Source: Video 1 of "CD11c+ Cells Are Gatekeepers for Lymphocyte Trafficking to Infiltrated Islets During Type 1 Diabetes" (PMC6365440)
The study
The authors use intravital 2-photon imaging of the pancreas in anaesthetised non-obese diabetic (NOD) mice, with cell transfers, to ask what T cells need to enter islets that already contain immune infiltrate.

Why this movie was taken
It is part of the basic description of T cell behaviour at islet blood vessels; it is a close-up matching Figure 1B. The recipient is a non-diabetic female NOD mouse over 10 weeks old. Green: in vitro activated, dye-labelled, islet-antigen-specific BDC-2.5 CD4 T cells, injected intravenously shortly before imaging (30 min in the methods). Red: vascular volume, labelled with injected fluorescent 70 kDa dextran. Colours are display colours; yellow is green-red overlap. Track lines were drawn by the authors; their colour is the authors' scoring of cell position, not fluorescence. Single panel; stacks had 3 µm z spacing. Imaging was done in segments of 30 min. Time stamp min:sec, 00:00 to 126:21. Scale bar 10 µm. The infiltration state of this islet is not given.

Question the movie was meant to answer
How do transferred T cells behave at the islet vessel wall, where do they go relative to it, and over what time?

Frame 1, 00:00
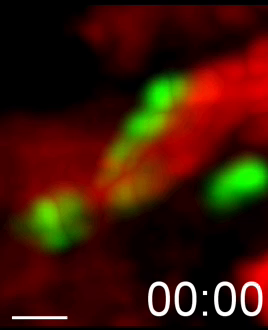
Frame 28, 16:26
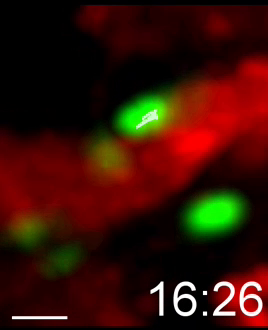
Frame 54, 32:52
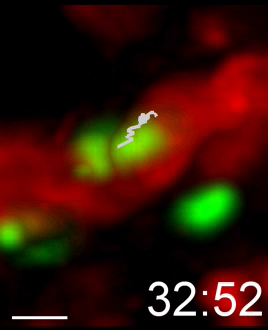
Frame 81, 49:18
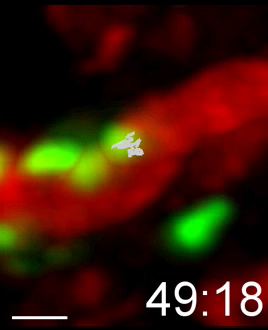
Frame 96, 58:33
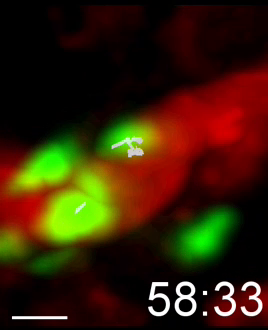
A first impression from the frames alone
The first tracked cell looks almost as dextran-free early on as it does after exit, then returns over dextran. Frames: between about 10 and 16 min this cell is a largely dextran-free oval bordered by dextran mainly on its inner side, much like its scored extravascular state at 103:45. By 32:52 it overlaps dextran broadly and only later makes the scored exit. Inference: it may have been partly or wholly outside and come back, lain in a wall recess, or displaced plasma. If it had been out, the 70 min luminal wait and the single exit would both need revising. The authors kept the luminal scoring, perhaps from 3D data not shown here.

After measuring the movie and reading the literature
Early dextran-poor T cell lies at vessel edge
One T cell that early in the movie looks as free of blood tracer as after it left the vessel was then lying across the vessel's edge rather than clear of it, and this flat view cannot tell whether it was in a dent of the wall, partly through it, or just at a different depth.

What cannot be tested comes first: without orthogonal slices or a wall label, this 2D movie cannot show whether the cell crossed the vessel wall. The evidence concerns one cell in one movie.

The observation is real. Red dextran signal within the first tracked T cell, relative to the local vessel, is 0.29 at 10-17.5 min (8 of 8 time points below 0.38), 0.91 at 28-50 min (21 of 21 above 0.60) and 0.26 after the scored exit. In the same frames an extravascular cell reads 0.04-0.14 and a dim neighbour over the lumen 0.47-1.08. So the cell is dextran-poor early, but not as dark as a cell lying in tissue.

Does that mean it was outside? A cell at the edge of a vessel displaces plasma, so position matters more. I drew a chord between the vessel edges on either side. In all 12 combinations of settings a smaller part of the cell lay beyond it at 10-17.5 min than at 90-127 min, and none did at 28-50 min. How much lay beyond it early is not fixed: 0.01 to 0.78. When the cell moved, dextran filled the inner half of its old site (0.38 to 0.87) and stayed; the outer half filled only transiently.

Several results go against a simple story. The vessel-edge dent seen early is also present at 28-36 min, when the cell overlaps dextran. Vessel edges wander by as much as the dent. Most important, the second cell scored as extravasated overlaps dextran strongly (0.61-0.97) from frame 141 on. So 1 of 2 scored exits would fail a dextran-overlap test, presumably because that cell lies above or below the vessel. By the same logic the first cell's 'return' may be partly a change of depth; it also dims as overlap rises.

I favour a cell lodged in a wall recess or partly pushed through (about 60% together, inseparable here), then a depth change (22%), full exit and return (8%) and identity switch (8%). Mechanism is inferred.

The paper covers much of this. Fig. 1B shows the cell at the edge at 2 min and over dextran at 28 min. Fig. 1C plots leading edges a few µm out that fall to zero before exit, without comment. Figs S1 and S2 add no time course. Spinal cord work already separates first protrusion from whole-body exit. Nothing here overturns the scored exit; the start of diapedesis in this one cell remains uncertain.

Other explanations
(1) Depth or projection: the shift over dextran at 28-50 min is movement above or below the lumen, so inside/outside never changed as it appears. For: 1 of 2 scored-exit cells lies over dextran; the tracked cell dims as overlap rises (r = -0.55). Against: the inner half of its old site fills. About 22%, raised after the second-cell check.
(2) Wholly outside early, then back through the wall. For: index equals the post-exit value; overlap cannot exclude an early exit. Against: early fraction outside below late in 12/12 settings; index above the same-frame extravascular cell (0.04-0.14). About 8%.
(3) Identity switch at about 17-24 min: the cell lengthens to 107 µm2 at frame 31 and a small dextran-free blob lies between it and the neighbour. Against: bright body followable. About 8%.
(4) Drift, wall motion, saturation or scaling. For: edge wander as large as the dent. Against: index uses local vessel brightness and same-frame controls. About 2% for the index itself; higher for the dent and refill.

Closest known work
Nearest opened: PMC6365440 (source), Fig. 1C, leading edges several µm beyond the vessel that return to zero before exit. Left as new here: only a per-cell dextran index for one cell and its non-uniqueness.
PMC5387098 (opened): spinal cord T cells; start scored as a protrusion outside the dye-filled lumen, completion as the whole body outside. Same scoring issue, other organ; no return in the passages read.
PMC9715433 (opened): T and B cells in lymph-node venules cross endothelium, then dwell (T 21 ± 18 min) in a perivascular channel. Similar pause, with wall labels; no return to the lumen in the passages read.
PMC4504024 (opened): neutrophil abluminal-to-luminal migration in vivo; the strongest reading's direction, different cell.
PMC6581778, PMC7753044: search abstracts only.

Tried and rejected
Dextran overlap as an inside/outside test: rejected, early and late values coincide in the tracked cell and the second scored-exit cell overlaps dextran. A fixed 'one third outside' figure: withdrawn, it ranges 0.01-0.78 with settings. The edge dent as specific to the early phase: withdrawn. Outer-half refill as proof: withdrawn. Digitising Fig. 1C: file not available to scripts, read by eye. Edge-at-cell values of 75 px are edge-finder failures; post-exit outer edge is clipped at 75 px and not used. Video 2 as a repeat: unsuitable.

